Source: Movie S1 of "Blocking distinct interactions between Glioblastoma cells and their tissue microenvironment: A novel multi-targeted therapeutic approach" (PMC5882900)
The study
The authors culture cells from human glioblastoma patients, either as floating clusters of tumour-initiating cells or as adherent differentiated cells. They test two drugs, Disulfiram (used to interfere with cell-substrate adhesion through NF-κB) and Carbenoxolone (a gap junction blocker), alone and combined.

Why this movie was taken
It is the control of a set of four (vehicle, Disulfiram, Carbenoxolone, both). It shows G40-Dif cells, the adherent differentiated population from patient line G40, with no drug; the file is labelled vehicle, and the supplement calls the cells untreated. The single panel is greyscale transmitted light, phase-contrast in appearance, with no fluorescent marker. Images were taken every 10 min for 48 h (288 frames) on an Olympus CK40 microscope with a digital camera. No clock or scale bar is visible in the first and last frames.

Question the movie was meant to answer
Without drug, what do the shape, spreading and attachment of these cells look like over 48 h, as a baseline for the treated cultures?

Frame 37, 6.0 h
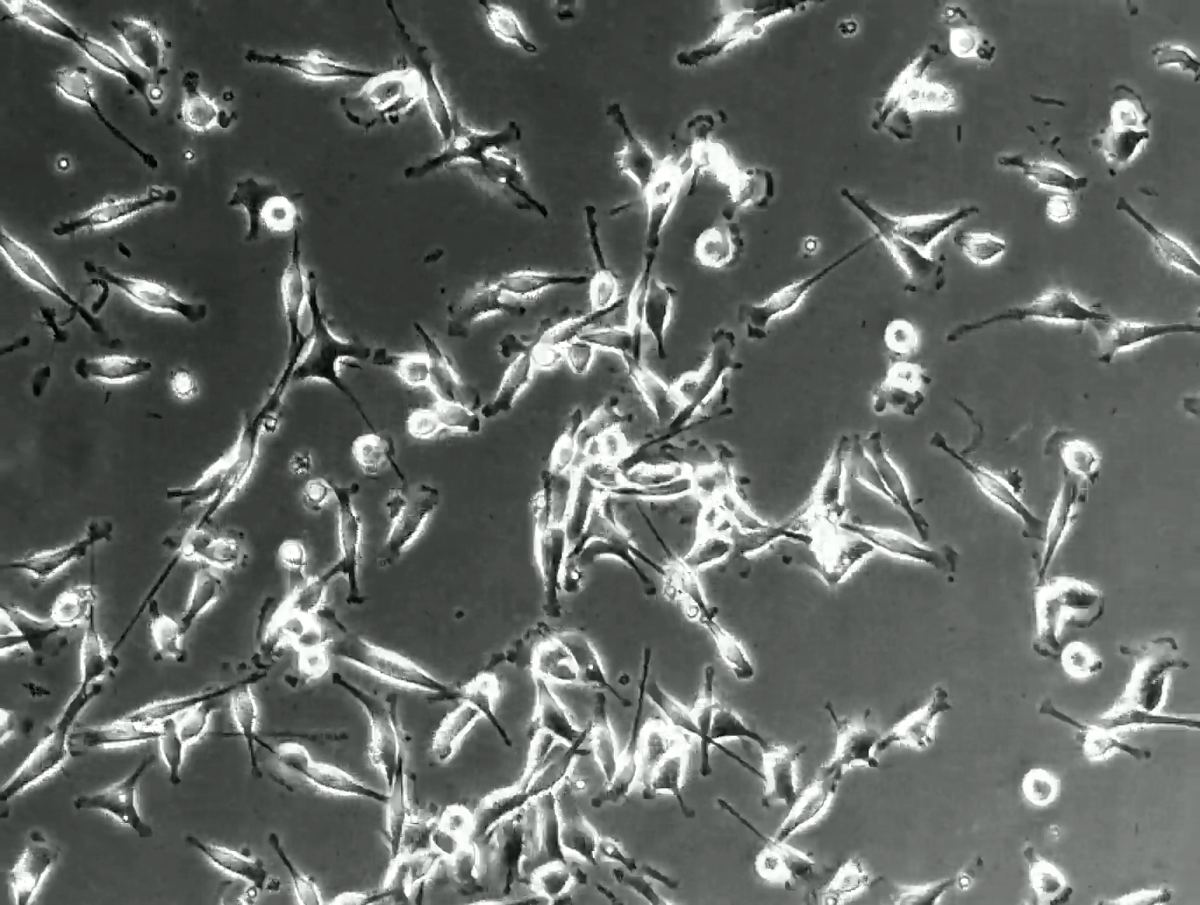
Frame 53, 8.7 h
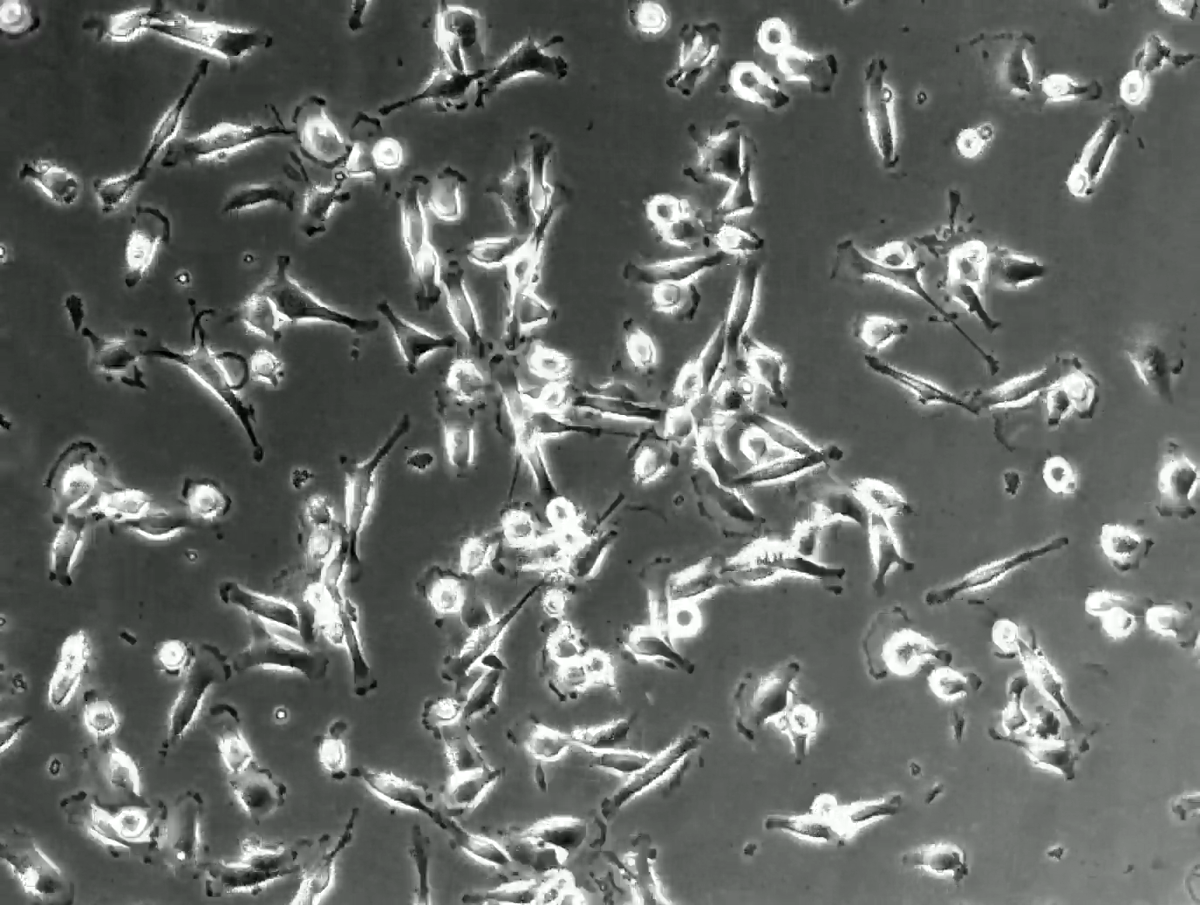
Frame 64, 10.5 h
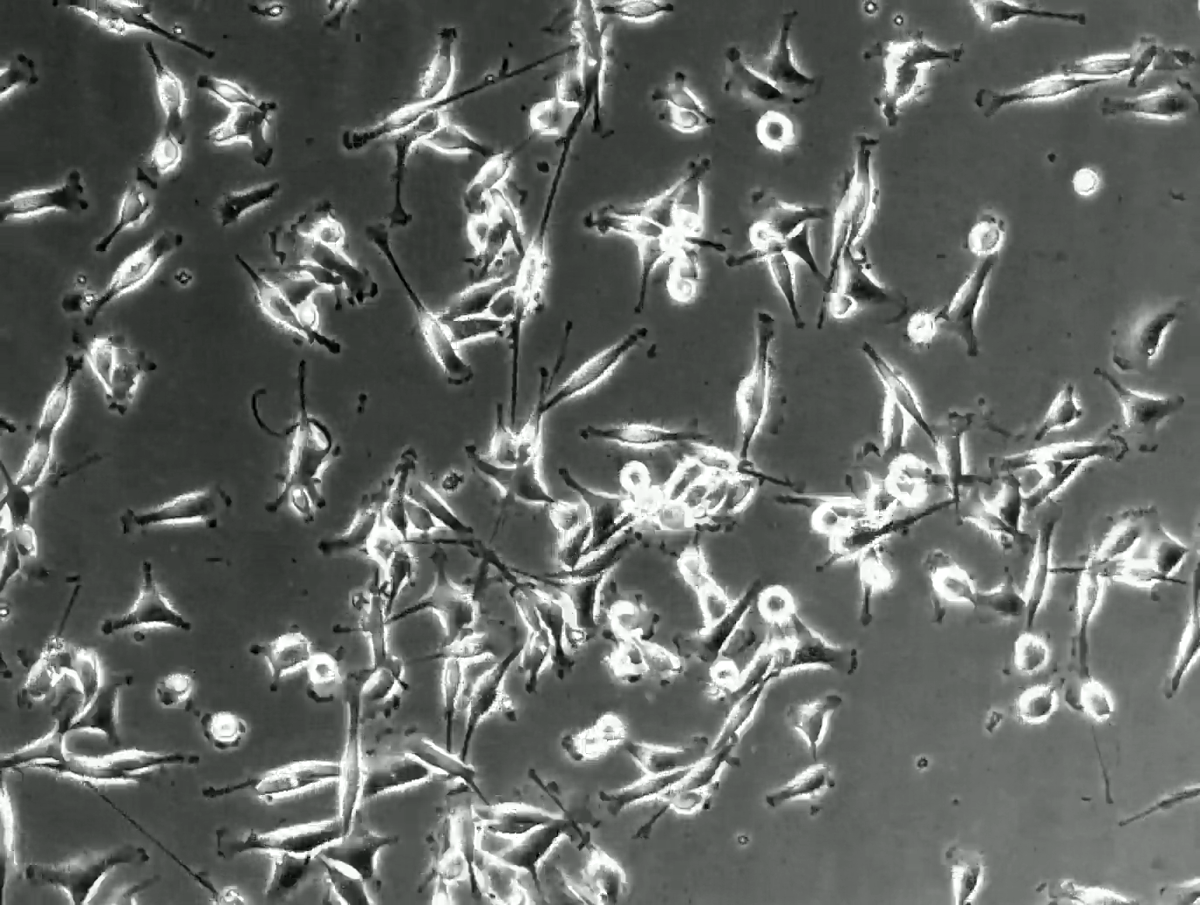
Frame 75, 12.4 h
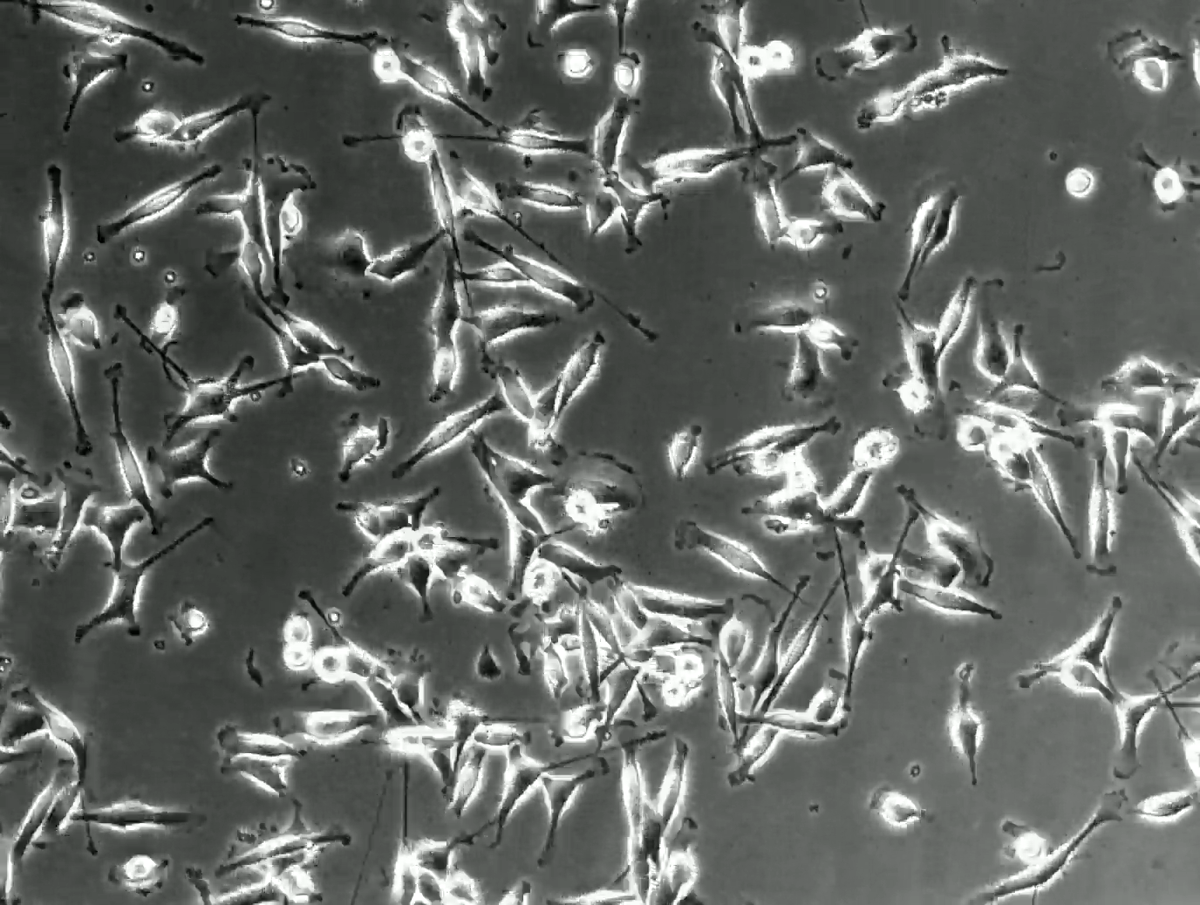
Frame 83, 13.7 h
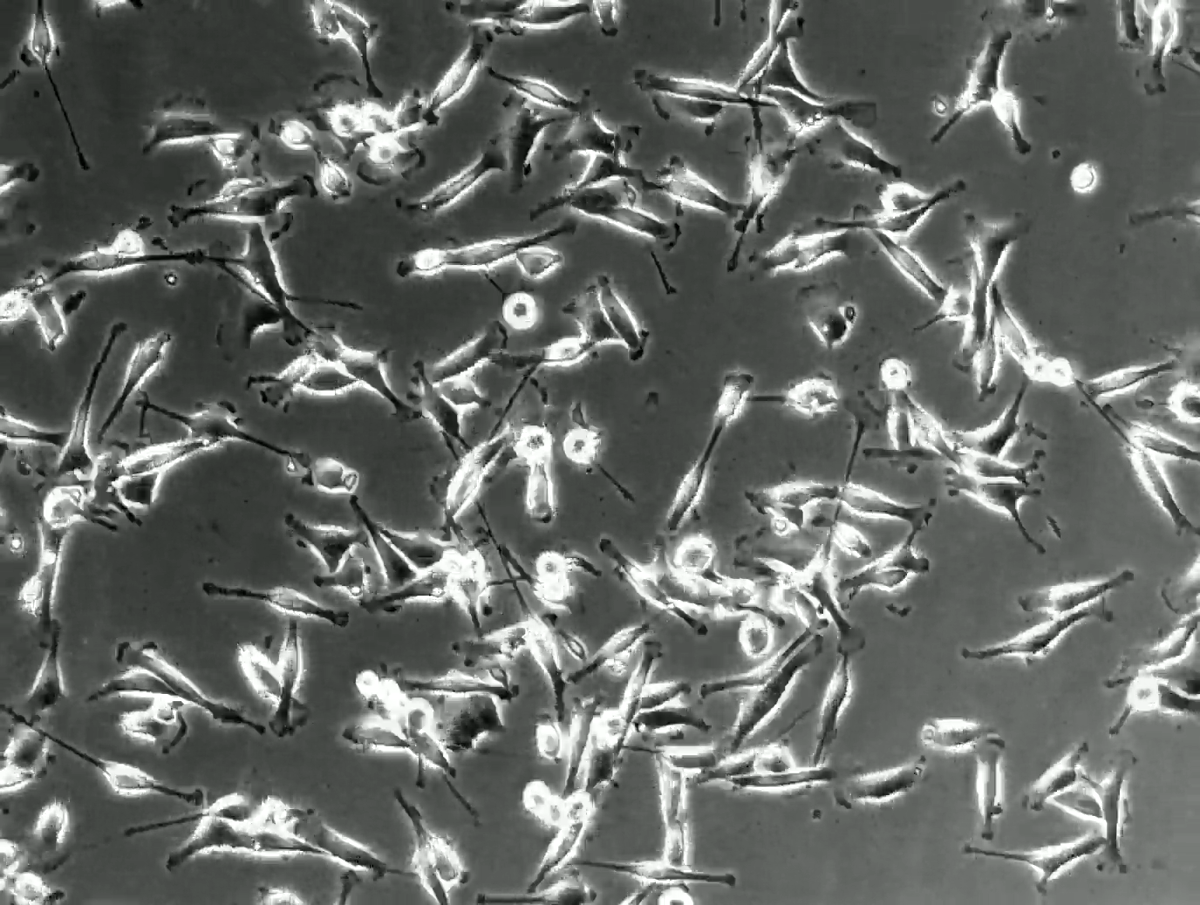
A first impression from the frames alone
Field-wide retraction and recovery in about half an hour without drug. Seen: at 8.7 h short, thick and round cells lie across the field, where spindles dominate at 8.2 h and again at 9.5 h. The earlier notes put the jump within one 10-min interval. Known: mitosis is not expected to round so many cells at once and let them re-elongate in about 20 min, whereas a RhoA/ROCK-driven contraction can. Inference: either a shared physical or chemical disturbance, or a contraction signal spreading from cell to cell. The second would matter here because one of the study's drugs blocks gap junctions. The background describes no such event.

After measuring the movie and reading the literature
A small one-frame excess of rounded cells
In an untreated culture of human brain-tumour cells, 51 of 134 measured bright cell bodies were compact in one snapshot near 8.7 hours, against about one in four in nearby snapshots; this is a small brief excess, not most cells rounding together, and its cause was not tested.

The first reader saw short, round cells across the untreated field at 8.7 h, with spindles before and after. A small version of this is in the pixels; the large version is not. In frame 53, 51 of 134 phase-bright bodies are compact, against 34 of 120 in the frame before, 34 of 138 in the frame after, and 185 of 757 in six nearby frames. That is about 18 extra bodies, so 'most cells' is wrong. The median width-to-length ratio is nevertheless the highest of 288 frames (0.42; z 7.6), and the direction holds across thresholds, more weakly at the lowest.

The test that a shared retraction needs came out against it. Bodies matched by position went from elongated to compact in 9 of 42 cases between frames 52 and 53, and back in 19 of 35 between 53 and 54. Both rates are ordinary, ranks 18 and 25 of 79 frame pairs. Matching finds only about half the bodies and misses the fastest, so this weakens the claim without ending it. A second detector, which recognises the rounded drug-treated culture, also sees no excess. Frame 35 is nearly as compact, and a rise is already under way at frames 50-51.

It is not a focus or stage fault: a fixed particle stays sharp and in place. Compression or an uneven interval is not fully excluded.

No cause was tested. Chance overlap of the cells' usual rounding and stretching is the likeliest reading, a slight disturbance of the dish the next. Sparse cells rise at least as clearly as crowded ones, which speaks against a signal needing contact, but only about 11 bodies could be measured in the dense area. Onset shows no steady order across the field, and ten-minute sampling could not resolve a fast wave.

None of three companion movies shows the event at frame 53; smaller excursions occur at other times, and a shared clock is not stated. The paper neither reports nor samples it: Figure 4b has points at 8 and 16 h, and Figures 5e and S8 start at 24 h. The nearest work opened describes rounding of glioma cells through RhoA/ROCK after SOX2 knockdown. Here nothing was perturbed, and what remains is one modest frame in one movie. Logged temperature and CO2, several fields filmed each minute, and full cell tracks would decide it.

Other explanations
1) Shared small disturbance (temperature, CO2, knock), about 30%. For: the excess is present on both sides of the field (x 0-300 z 3.9; x 900-1200 z 5.2), lasts one frame, and image change is low from 54 to 55. Against: ordinary matched rates, weak middle bands (z 1.8 and 1.1), earlier rise at 50-51, no debris shift. Needs temperature, CO2 and handling logs: none available.
2) Diffusible contractile factor (LPA, S1P, ATP) via RhoA/ROCK, about 8%. For: sparse cells rise too (mean ratio 0.52 vs 0.37-0.45 in frames 47-52). Needs inhibitor or medium transfer: cannot be run.
3) Contact or gap-junction signal, about 4%. For: right side is raised at frames 50-51. Against: sparse cells rise at least as clearly; dense bin has only about 11 bodies, so that comparison is weak; no steady order of onset. Needs a calcium reporter: cannot be run.
4) Uneven interval, compression or frame quality, about 7%. For: correlation pattern, and frame 53 has the lowest whole-frame detail of frames 48-58 (2.27). Against: background detail within the range of neighbours, debris sharp.
5) Mitosis, about 1%. Daughters were not counted, so this is judged from brevity only.

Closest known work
Nearest opened: PMC3228695 (passages): glioma cells contract, round and move in a RhoA/ROCK-dependent amoeboid way after SOX2 knockdown, seen by live imaging; the authors' control cells did not. Same tissue and shape change, but a genetic cause and single cells. PMC8191289 (opened, passages): LPA contracts fibroblasts through RhoA/ROCK; a known agonist, none here. Seen only as abstracts in the search: PMC13147160 (cold suppresses T-cell crawling); PMC5640625 (astrocyte calcium waves through gap junctions and ATP). What would be left as new is only that untreated G40-Dif cells show a one-frame excess; with no cause tested and ordinary matched rates, it is not a new phenomenon. Six title-and-abstract searches found no report of it.

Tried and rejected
Focus or stage shift: rejected on one fixed debris particle. Threshold dependence: same direction at all settings, weaker at the lowest. Position-matched shape changes: came out ordinary. Blob detector: no excess. Whole-cell masks: 4-16 objects a frame, too few. Travelling front: no consistent order. Codec smoothing: not wholly excluded. Companion-movie measurements timed out in checks in part and were completed in checks. Not run: daughter counts, full single-cell tracks.

